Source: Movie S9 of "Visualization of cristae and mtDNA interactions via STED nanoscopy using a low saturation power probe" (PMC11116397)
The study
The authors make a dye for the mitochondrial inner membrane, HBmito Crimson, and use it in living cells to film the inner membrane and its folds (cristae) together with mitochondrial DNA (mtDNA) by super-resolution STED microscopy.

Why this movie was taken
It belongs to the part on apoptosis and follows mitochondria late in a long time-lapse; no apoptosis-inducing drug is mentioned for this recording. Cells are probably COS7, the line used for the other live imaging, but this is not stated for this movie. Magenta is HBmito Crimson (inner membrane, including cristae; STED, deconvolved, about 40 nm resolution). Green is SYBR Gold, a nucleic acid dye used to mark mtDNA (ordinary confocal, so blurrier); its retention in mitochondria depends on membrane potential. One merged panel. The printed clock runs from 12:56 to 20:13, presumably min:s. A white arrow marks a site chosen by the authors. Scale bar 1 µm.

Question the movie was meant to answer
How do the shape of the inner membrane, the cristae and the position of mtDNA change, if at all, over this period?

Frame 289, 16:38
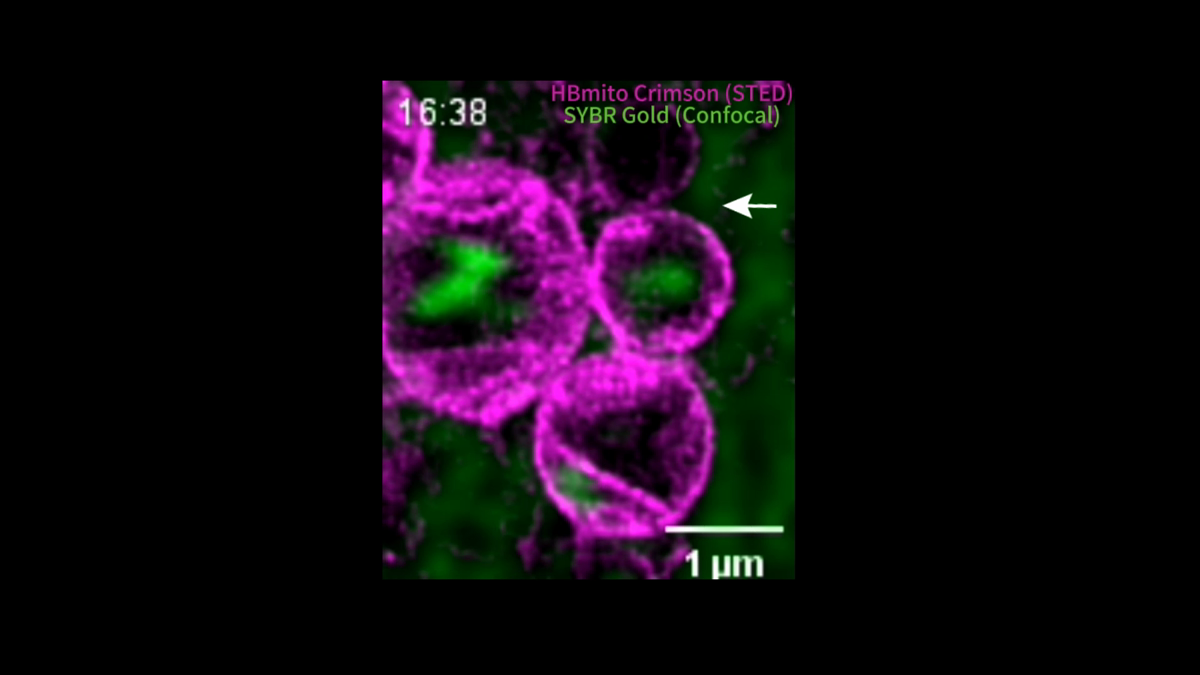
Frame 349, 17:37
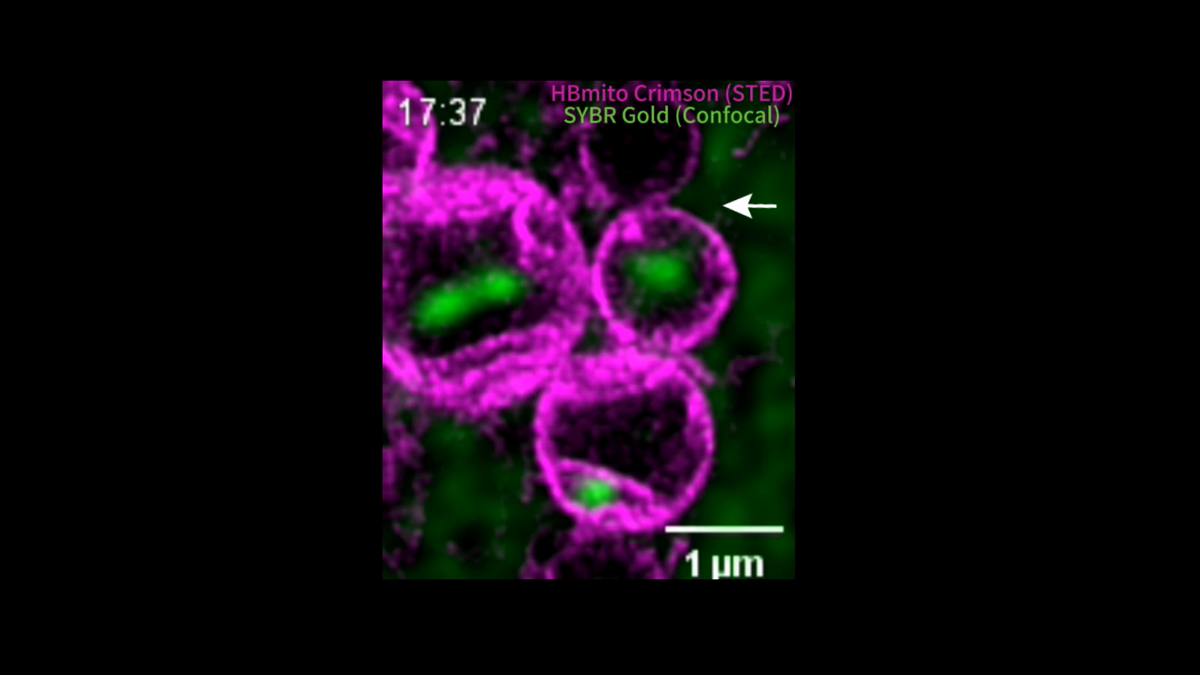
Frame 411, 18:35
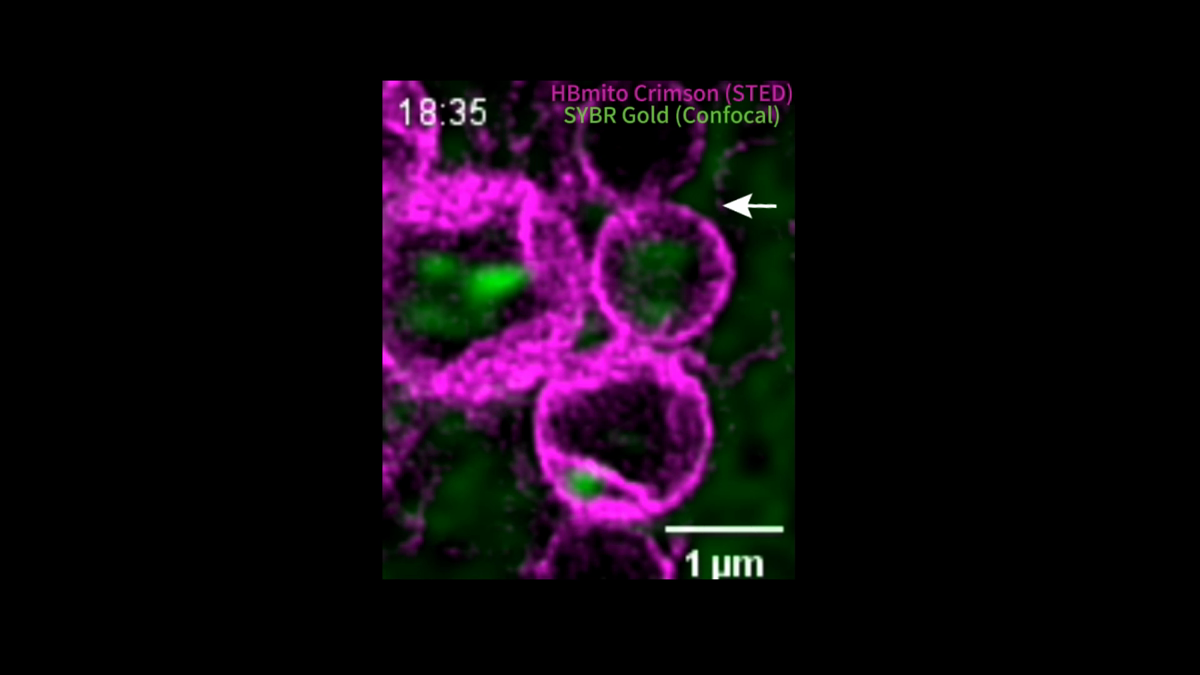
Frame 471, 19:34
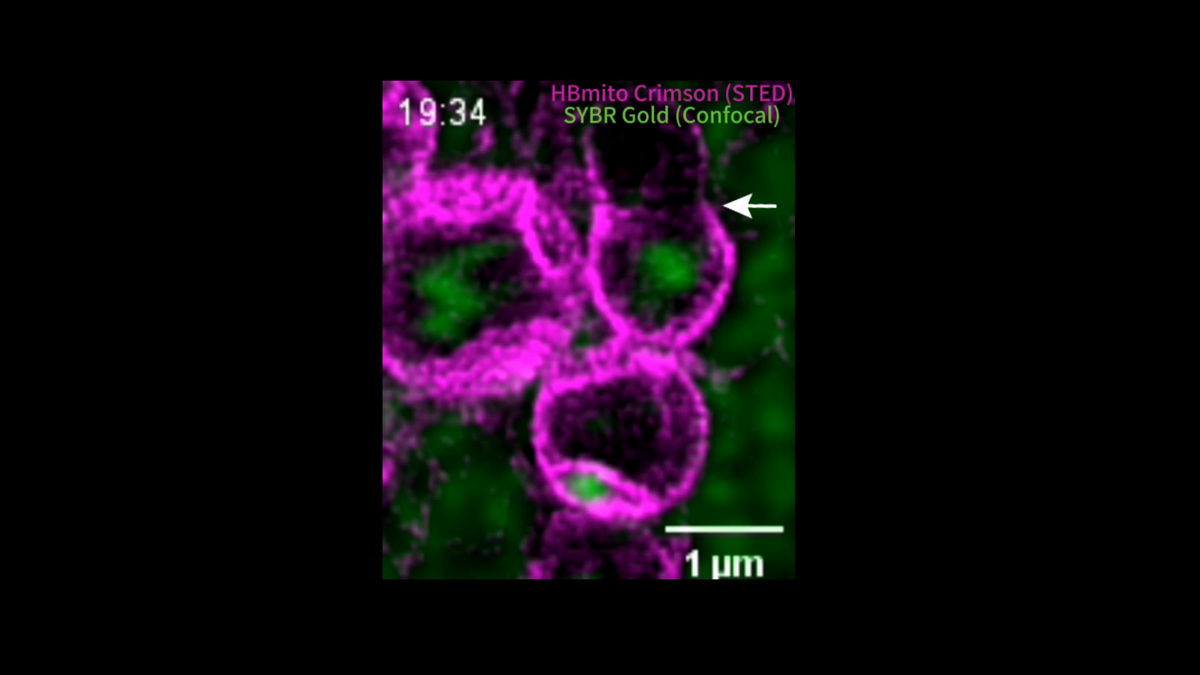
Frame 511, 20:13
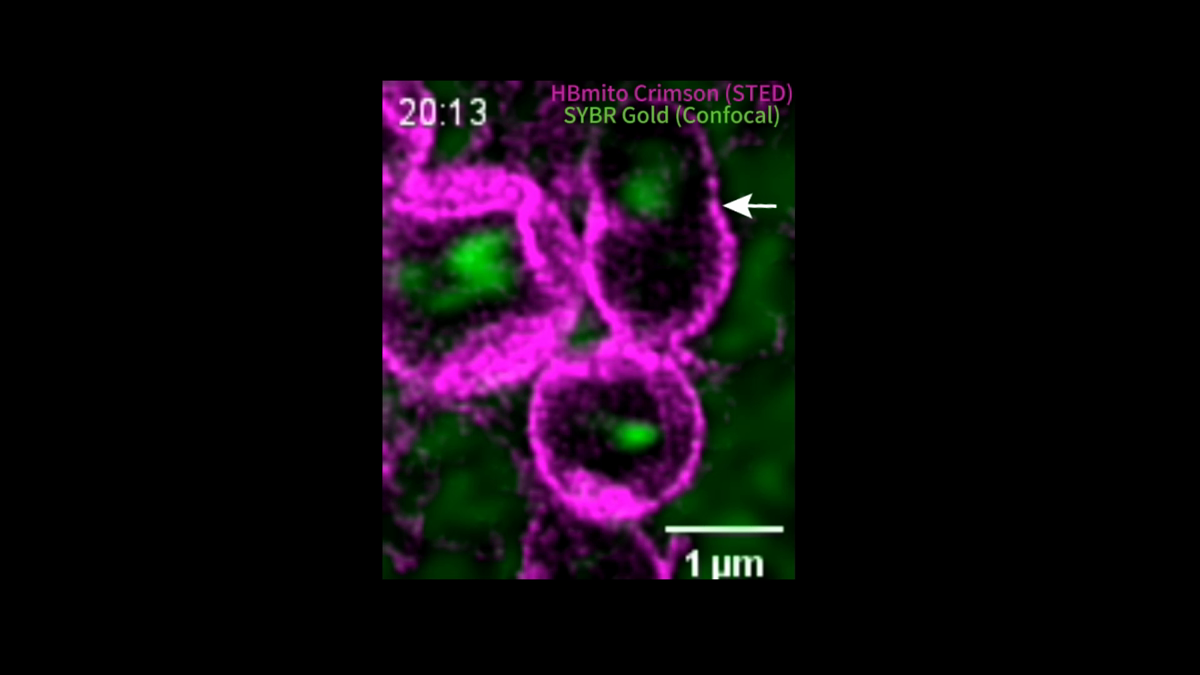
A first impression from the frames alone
A broad partition is lost, and mtDNA then passes from the sphere into the former bleb. Seen: the wall between sphere and bleb is present until about 18:48, fades from 18:55, and from 19:08 the side walls run together into one waisted outline. The sphere's mtDNA reaches the upper part of the sphere at 20:00 and stands in the bleb half at 20:13, leaving no distinct spot in the sphere. This is the clearest sign that the two now share a matrix. No narrow neck that slowly widens is visible in this plane; the whole broad contact fades. Inference: a partition breaking down across its width, or an opening that began out of plane. mtDNA following loss of the barrier fits passive entry better than mtDNA pushing the bleb out.

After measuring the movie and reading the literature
Membrane wall opens quickly before mtDNA enters bleb
In one event, the membrane wall between a DNA-holding mitochondrial sphere and an empty bleb dimmed sharply within about 13 seconds, the gap then widened for over a minute, and the mitochondrial DNA appeared inside the bleb outline only in the last image.

This is one event in one movie, and the data are a single optical section. Tests of shared matrix (3D sections, a matrix marker, photobleaching) cannot be run, so continuity and mechanism stay untested.

A small DNA-holding mitochondrial sphere sits beside a thin-walled bleb without visible mtDNA. The first reader said that a broad wall between them is lost and that mtDNA then enters the bleb. Much of that holds, but the geometry differs.

The wall loss is real. Between 18:48 and 18:55 the middle and right parts of the contact lose about a third to two fifths of their inner-membrane signal and keep falling. In 12 of 12 measuring windows the largest drop of the movie falls at this image or the next. Other walls keep 90-102% of their signal, including a second sphere-bleb contact, and the sphere does not jump in position or size. Before the step there was no single shared partition: two closed outlines touched over about 0.4 µm, with an open cleft on the right. The cleft closes, the side walls join, and the opening grows, unevenly, from 0.13-0.29 µm to about 0.57 µm. So widening is visible, against the reader's statement. The left part weakens later, and a crista-like stub remains.

mtDNA stays in the sphere for about 70 s, then moves about 0.46 µm in 13 s past the stub. Only in the last acquired image is the green signal well inside the bleb and almost gone from the sphere, and it carries no depth information.

The best reading is inner-membrane herniation with a narrow or out-of-plane neck that opened fast and dilated (inference, about 50%). The bleb grew for nearly six minutes before mtDNA entered, so mtDNA did not push it out. Fusion of two separate compartments is not excluded (about 25%): the outlines looked closed, and the bleb's parent is uncertain. Against easy fusion, two other touching pairs stay walled, one here and one in Movie S10 for about 14 minutes.

The authors report the barbell and mtDNA entry. Their figure goes from separate circles at 15:39 to joining outlines at 18:55, and their model draws an open neck. They do not describe the wall, its fast loss or the delay. Herniation carrying mtDNA is established, and separate crista-free compartments are known from tomography. None of three other movies (S6, S8, S10) showed a similar merger in the frames viewed. What is new is a timing detail of a known process, seen once.

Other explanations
1) Fusion of two separate inner-membrane compartments (a neighbour's bleb or a pinched-off fragment): about 25%. For: two closed outlines with a cleft, then a fast merger and dilation. Against: sealing in 3D unproven; two other touching pairs stay walled (lower sphere with dim bleb; S10 bleb pair).
2) Tilt or z drift bringing an already open barbell into view: about 15%. For: single 2D section. Against: other walls keep their intensity, sphere centre and radius do not jump, merged outline persists and widens for 78 s. Local turning of the bleb alone is not excluded.
3) mtDNA above or below the bleb at 20:13: about 15%. For: confocal green, one image. Against: stepwise track through the opening with loss from the sphere.
4) Bleaching or display scaling: under 3%, against the control walls.
5) A partition breaking along its whole width at once (first reader's favoured form): about 10%. Left part has no step at 18:55 and the gap grows.
Rivals 3 and 4 concern different parts of the claim, so the figures do not add to 100%.

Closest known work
Nearest: PMC11116397 (opened, source), same event, mtDNA moving into a barbell-shaped hernia. Left as new: only the order and timing in this one event (two closed outlines, fast opening, widening, about 70 s delay).
PMC6120664, Riley 2018 (opened, passages): outer-membrane pores widen, inner membrane with matrix and TFAM/mtDNA is extruded; there the widening is of the outer-membrane pore; no inner-membrane wall in the passages read.
PMC6361589, 2019 Bax cryo-tomography (opened, passages): several inner-membrane compartments in one outer membrane, one with cristae and one without; static.
PMC8901441 (opened, passages): BAK/BAX set the pace of mtDNA release; no inner-membrane neck in the passages read.
PMC11385563 (opened, passages): commentary on the source; this event not discussed in them.
McArthur 2018 Science (not opened; image reproduced in Fig. S13e): hernia containing mtDNA.
PMC7616637 (not opened, opening lines): herniation through VDAC1 pores giving inner-membrane vesicles without matrix.
PMC7299343 (not opened, opening lines): Opa1 forms in inner-membrane pore opening in vitro; bears only on the fusion rival.

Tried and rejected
Bleaching, focus and scaling: rejected by walls in the same frames. Sphere rotation or drift: no jump in centre or radius, local bleb turning not excluded. Exact one-frame timing: weakened, since 9 of 12 windows put the largest drop at frame 437, not 430. Repeated frames: only distinct images used. Dye equalising as a continuity test: bleb wall rises only late (about 60 to 108) and dye can reach both walls from outside, so not used. Some waist and notch values jump between walls and specks and were not relied on. First crop missed the area. Same merger sought in S10, S8 and S6, not found.

